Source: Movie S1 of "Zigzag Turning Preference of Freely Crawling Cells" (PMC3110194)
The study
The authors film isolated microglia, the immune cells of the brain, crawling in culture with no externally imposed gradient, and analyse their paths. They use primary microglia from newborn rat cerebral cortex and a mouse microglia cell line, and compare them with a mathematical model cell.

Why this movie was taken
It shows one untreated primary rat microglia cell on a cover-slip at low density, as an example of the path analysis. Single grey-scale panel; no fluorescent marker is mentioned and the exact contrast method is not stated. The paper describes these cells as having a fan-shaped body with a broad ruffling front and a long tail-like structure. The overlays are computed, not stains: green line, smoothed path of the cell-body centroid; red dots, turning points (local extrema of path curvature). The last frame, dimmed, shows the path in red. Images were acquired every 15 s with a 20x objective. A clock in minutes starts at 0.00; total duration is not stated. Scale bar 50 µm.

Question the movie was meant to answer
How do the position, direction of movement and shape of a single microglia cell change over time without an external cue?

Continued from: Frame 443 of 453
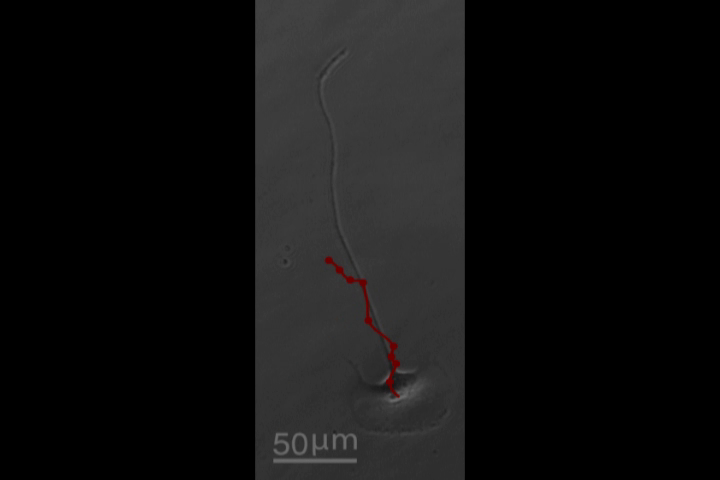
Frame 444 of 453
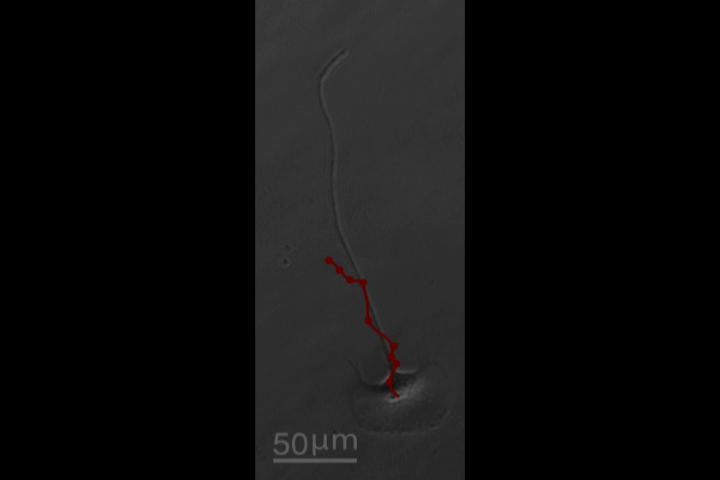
The microglial cell does nothing new here. Its last recorded image is only fading further, with the lamella, rear edges and tail unchanged, so no crawling time passes.

The held image does hint that the cell may have been turning before recording began. The outermost 20 µm or so of the tail meets the rest at a sharp bend of roughly 55–60°, similar in size to the larger turns in the track. A bend of that size was already there at time zero and kept its place while the tip slipped by several micrometres. Tension from the advancing body should straighten a loose strand, as it did near the tail base, so adhesion probably holds the tail at or near this bend more firmly than at its very tip. The bend could therefore preserve an earlier change of heading. It could also come from uneven adhesion or an older side process, and without earlier frames it cannot be counted as another turn.

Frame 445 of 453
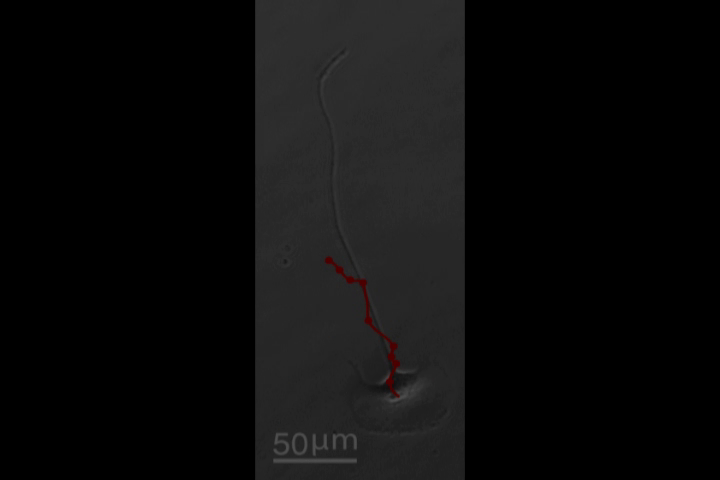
The microglial cell does nothing new here. Its last recorded image is only fading further, with the lamella, rear edges and tail unchanged, so no crawling time passes.

The held path does show that the marked turns are not equal steering events. Across the first turning point, the centroid's heading shifts by less than about 10°, and at the sixth by perhaps 20–30°, against roughly 65–75° at the third. The first mark may reflect a brief imbalance in protrusion or traction between the flanks, or a small tracking error. The second, at about 30°, followed the visible withdrawal of one flank, and the third came as the other let go. Counting turning points alone could therefore overstate how often leadership really passed between flanks.

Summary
The microglial cell crawls by extending a fan-shaped lamella while its body follows and the far end of its tail stays nearly fixed. In other crawling cells, actin assembly, adhesion and myosin contraction drive these steps; here they are inferred. From 0 to about 32 min, the centroid travelled roughly 100 µm at about 3 µm/min, ending about 90 µm from its start. The cell steered by spreading or withdrawing its flanks. One withdrew mostly by 7.3 min, before the second turn; the flank near the tail base let go from about 9.7 min, at the third and sharpest turn; it spread again around 16 min, at the fourth. The fan became nearly symmetrical by about 22 min, widened to 70 µm around 29 min, then narrowed. The tail nearly doubled to about 200 µm.

Eight turns follow the dot at the path's start. The cell's image stops changing near 32.1 min; the last minute of the clock and the dimming show a held image.

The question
The movie answers this clearly for one cell, but only partly as a general rule. Without an imposed gradient, the cell kept its front–rear polarity and advanced persistently while its heading swung from side to side and its flanks changed shape. Frames 14, 117, 171, 225, 266, 354 and 408 show the changes; frame 435 gives the whole path. From the second turn on, successive turns alternate in direction, mostly by roughly 30–75°, which keeps the route fairly straight. Amoebae without cues also alternate left and right turns (PMC3310873). However, turns are unevenly spaced, and curvature extrema tend to alternate on winding paths. Eight turns cannot distinguish a noisy rhythm from random switching, nor exclude local substrate effects.

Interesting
1. The tail lengthened by about 90 µm while its tip slipped only about 5 µm overall, apparently drawing in and reaching out again near 29–31 min. The bend behind the tip kept its place. The cell can therefore advance without releasing its rear, and probably feeds material into the tail. Anchorage is clear; supply is a guess. Membrane and microtubule labels could test supply, and laser cutting could test whether the tail stabilises heading.

2. The lamella reoriented before the thick body: the flank spread by about 16.5 min, but the body swung mostly after 17 min. Near 10 min, too, one flank let go before the body slid forward. Changes at the rim may set the next heading. The tracked centroid lies between the body's centre and the fan's, so its turns can precede those of the body. I am moderately sure of this order, from two turns. Measuring edge-to-body lag in many cells, and activating Rac with light on one flank, would test cause.

3. Speed did not follow turning consistently. The centroid slowed to a little over 2 µm/min at 5–7 min and under 3 near 17 and 22 min, yet moved at more than 4 µm/min through the sharpest turn near 10 min and around the small turn near 26 min. Speed may depend more on which flank is being lost or gained than on turning itself. Confidence is low; unsmoothed tracks, traction-force imaging and adhesion markers could test it.

